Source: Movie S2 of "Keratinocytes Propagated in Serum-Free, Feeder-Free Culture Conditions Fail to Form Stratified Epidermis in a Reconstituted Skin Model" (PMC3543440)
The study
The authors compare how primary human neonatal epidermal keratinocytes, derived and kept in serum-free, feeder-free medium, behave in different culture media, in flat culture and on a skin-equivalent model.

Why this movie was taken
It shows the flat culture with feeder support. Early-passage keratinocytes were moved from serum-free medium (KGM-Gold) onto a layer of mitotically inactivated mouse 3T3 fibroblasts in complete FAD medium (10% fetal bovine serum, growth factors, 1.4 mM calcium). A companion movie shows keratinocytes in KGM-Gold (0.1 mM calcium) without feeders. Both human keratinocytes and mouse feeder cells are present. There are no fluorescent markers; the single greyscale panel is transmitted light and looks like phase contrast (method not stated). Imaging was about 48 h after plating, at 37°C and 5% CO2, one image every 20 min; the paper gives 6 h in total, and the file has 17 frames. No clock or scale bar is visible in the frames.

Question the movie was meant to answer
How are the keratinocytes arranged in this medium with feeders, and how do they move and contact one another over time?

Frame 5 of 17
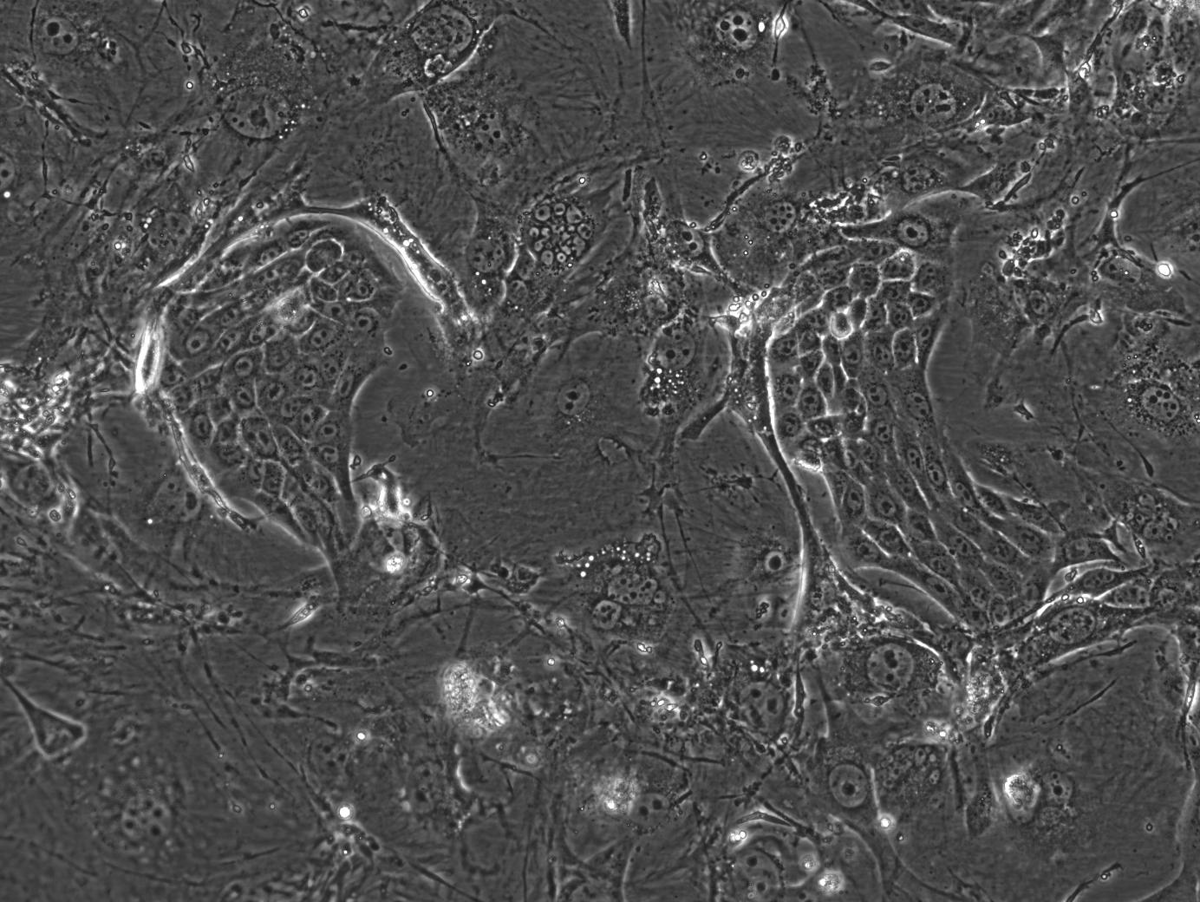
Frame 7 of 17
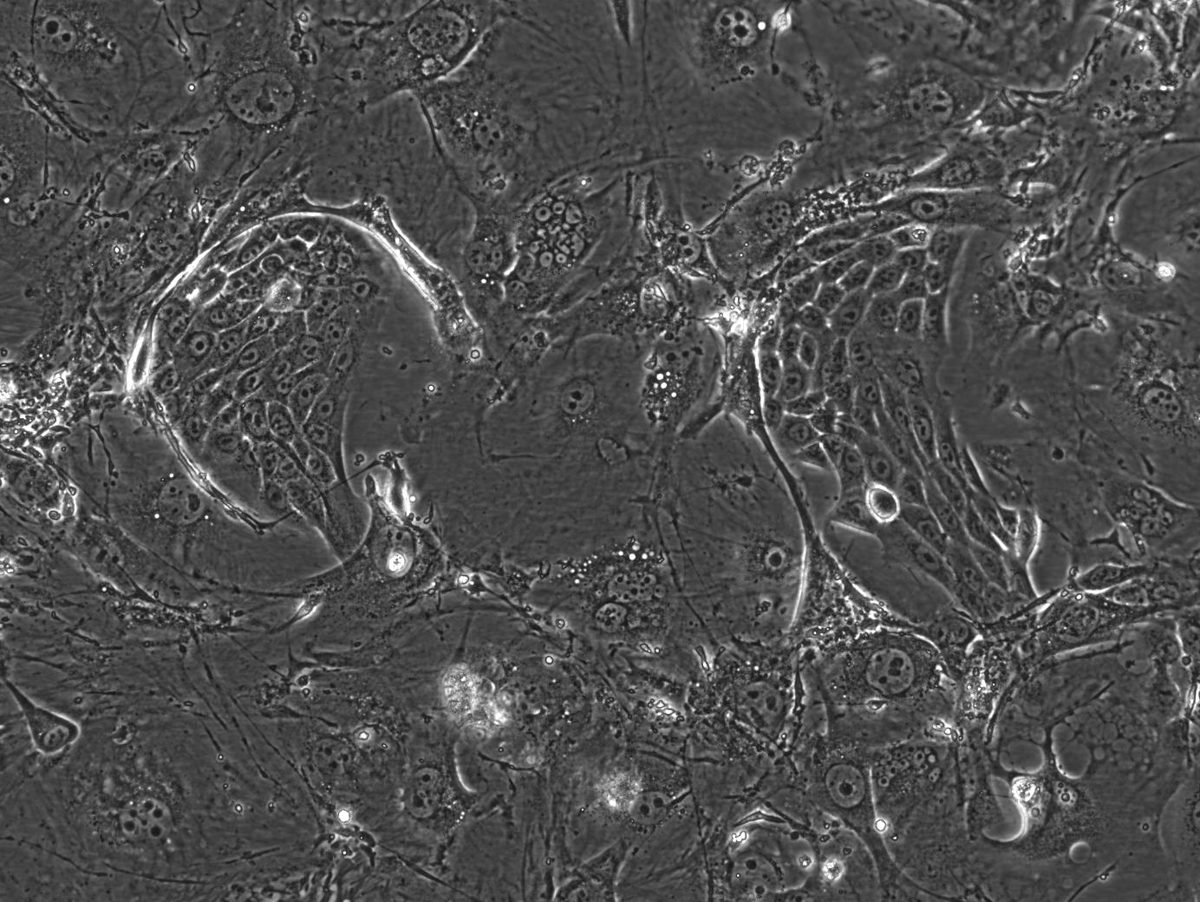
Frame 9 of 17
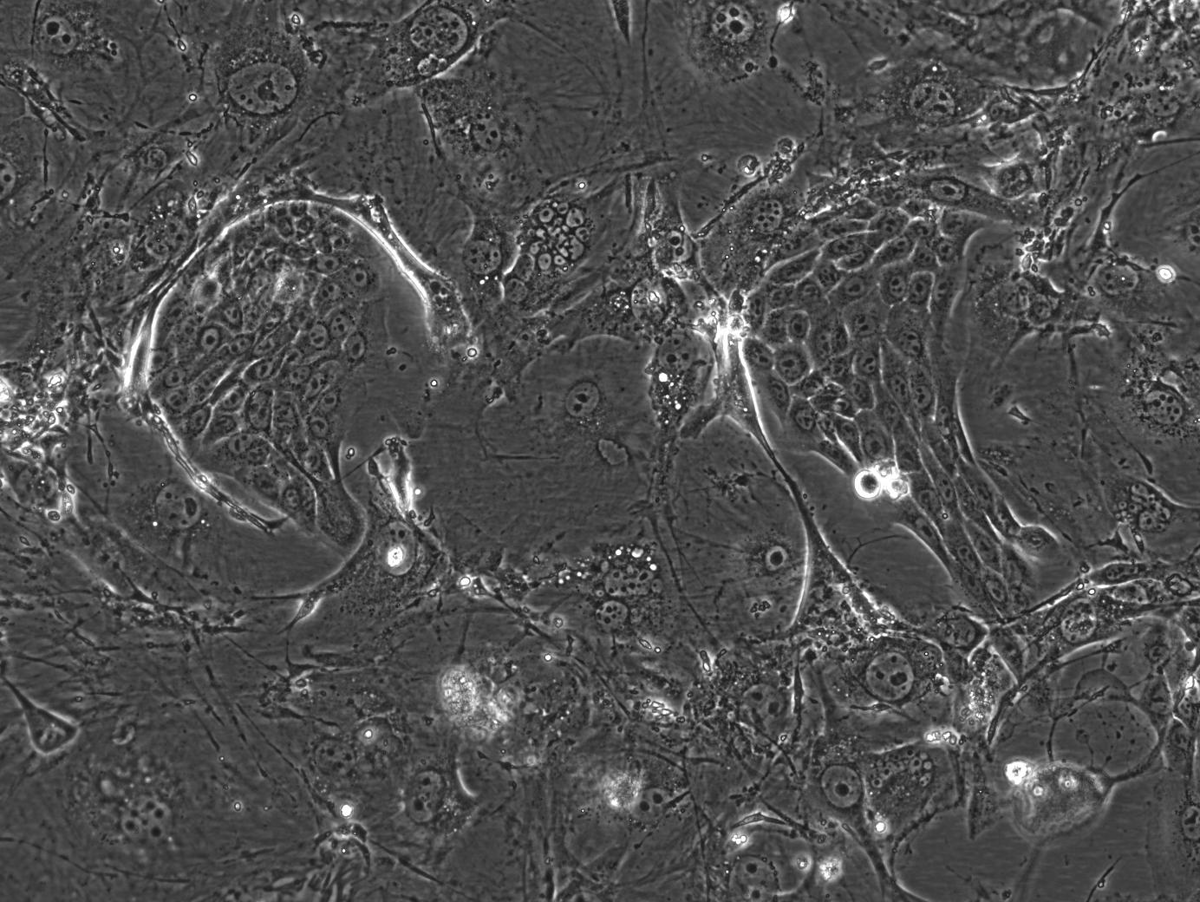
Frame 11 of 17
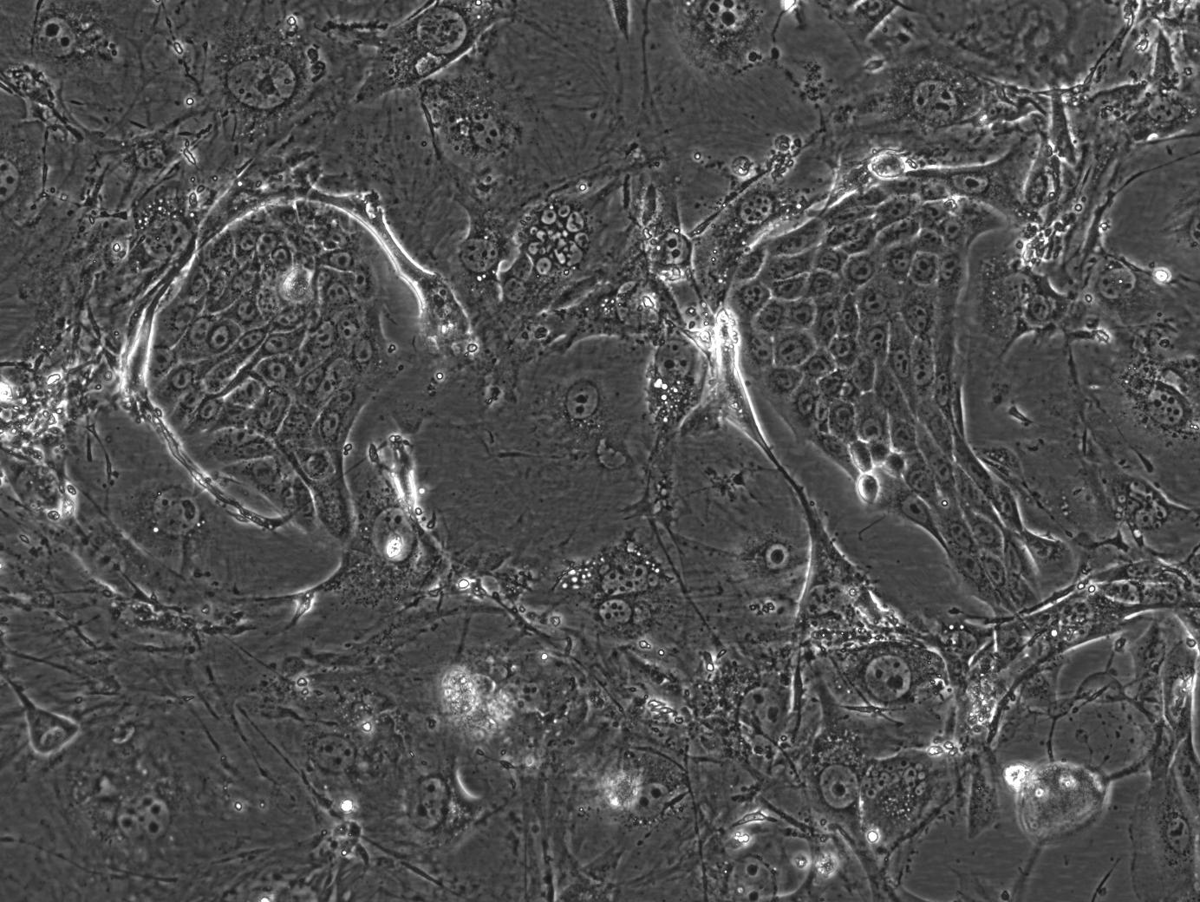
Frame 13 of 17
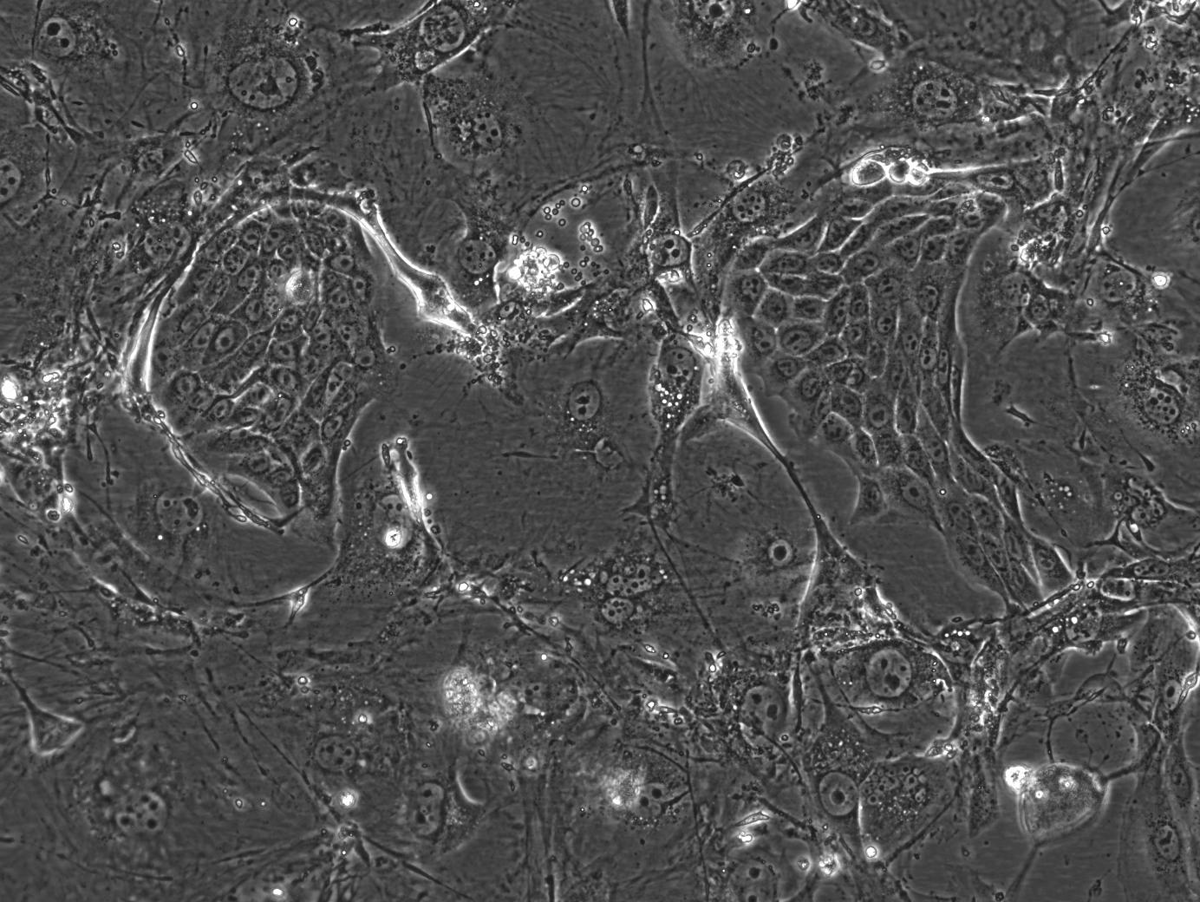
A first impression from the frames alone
An elongation domain appears to spread from the anchored rear toward the front, leaving a polygonal half beside it. Seen: aligned, elongated cells lie mainly in the lower part at frames 5-7. By frames 15-17 long parallel files reach well up the free-edge half, while feeder-side body cells stay mostly polygonal. Inference: strain from the lagging rear may be transmitted cell to cell and divide one sheet into a tensed, file-like domain and a less stretched domain. Alternatively, cells elongated early are carried upward with the flow. The notes describe the tail but not this advance or the side-by-side boundary.

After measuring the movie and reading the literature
Elongated skin cells are mostly carried forward
In one moving colony of skin cells, the aligned cells near the front of the long files had already aligned further back and were carried forward: none of 9 followed cells at or ahead of the front of the files clearly gained alignment later, so elongation does not appear to spread forward.

What could not be tested comes first. Whether the rear pulls on the sheet needs a cut or force imaging; neither exists here. There is one colony of this kind and no control sheet. The cause is therefore open.

The first reader saw long parallel files reaching up the free-edge half of the right colony by frames 15-17 and proposed that elongation spreads from an anchored rear toward the front. The files are real, and cells on the feeder side are rounder. Drift is negligible.

The key question is whether new cells elongate or the same cells are carried along. All 5 forward file cells that I followed from frame 5 moved 130-163 px upward. All 10 file cells gained alignment between frames 1-2 and 4-6, front and rear together, so the onset was not rear-first. After that, 0 of 5 forward file cells and 0 of 4 cells just ahead gained more than 0.1, against 3 of 5 rear cells. One of those three failed a tracking check; excluding both failed tracks leaves 2 of 3. Because the measure detects the early gain in 10 of 10 cells, its failure to find a later one further forward counts. The elongated cells at the top of the files were mostly carried there.

Several measurements weaken this. At the finest window, 2 of 5 forward cells do gain. The late rear-to-front gradient is not significant per cell at two of three windows; it is clear only in overlapping grid patches. The upper group still stretched 1.34-fold and narrowed to 0.62, though the rear stretched more, 1.99-fold, narrowing to 0.48. Median aspect ratio in the edge half rose from 1.94 to 2.40. The upper limit of alignment moved 60-75 px from frame 5, but 125-137 px if counted from frame 6, about as far as the cells. Forward transmission as a minor contribution is not excluded.

Feeder-side patches (n=15) lost net alignment by frame 10 and ended turned by about 60-75 degrees. Part of the contrast between halves is that turning, not sparing from stretch.

The source paper says only that colonies move as a connected group; Fig 1 shows the left colony and tracks without shape. The nearest paper I opened reports epithelial colonies elongating through aligned cell elongation. What remains new is a descriptive pattern in a single colony.

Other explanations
1. Strain passed from the rear newly elongates cells further forward (first reader): about 10%. For: rear lags; upper group strain x1.34; 2 of 5 forward cells gain at the 10-px window. Against: 0 of 9 at the 16-px window; early onset was simultaneous, not rear-first; upper track pair 1-3 went 66->55 px while rear pairs grew (7-11 70->92, 11-12 27->53). A small contribution is not excluded.

2. Early alignment made by the cells along the free edge (self-propulsion or edge cable), independent of rear anchorage: about 35% as cause of the early alignment; compatible with the main explanation. For: the free-edge track 6 is at 0.60 at frame 3 and 0.60-0.81 after. Untested without actin or forces.

3. Imaging artefact (drift, focus, phase halo): about 5%. Drift is negligible. Boundaries brighten through the movie, but alignment falls on the feeder side while rising at the rear.

4. Tracking error large enough to reverse the result: about 5%. 8 of 10 file cells and 4 of 4 ahead cells return within 8 px; n7 and n10 do not, and the n10 marker leaves its nucleus. Only 121 of 240 grid seeds passed.

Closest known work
Nearest opened: PMC7850623 (passages). MDCK colonies elongate mainly through cell elongation, in the direction of mean cell anisotropy. Same: colony shape change with aligned cell elongation. Differs: spreading circular colonies, no feeders, no lagging rear. Left as new: only the particular pattern in this one colony (carried files, stretched rear, turning feeder side).

PMC6131553 (passages): serum-triggered collective migration of human keratinocyte sheets with neighbour-aligned polarity. Differs: confluent sheets, no free-edge files.

PMC6904747 (passages): optical-flow speed of human keratinocyte colonies on 3T3 feeders. Same culture type; no strain or alignment map in the passages read.

Abstract openings only: PMC7591531, MDCKII cells elongate at an advancing front; PMC11059169, stress and cell-shape axes can be misaligned, so shape alone does not give tension.

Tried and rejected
TV-L1 optical flow returned no output; block matching replaced it (median scores 0.66-0.74). The fixed-band alignment limit is too noisy to decide between spreading and carriage. Marker watershed was kept only as a rough check. A strain fit over the whole file group had residuals up to 25 px, so subgroups were used. My first statement that the tissue order is the reverse of the proposal was withdrawn: early onset was simultaneous, and the late rear gain is seen in only 3 of 5 cells. Zoomed crops were used only to check the tracks.

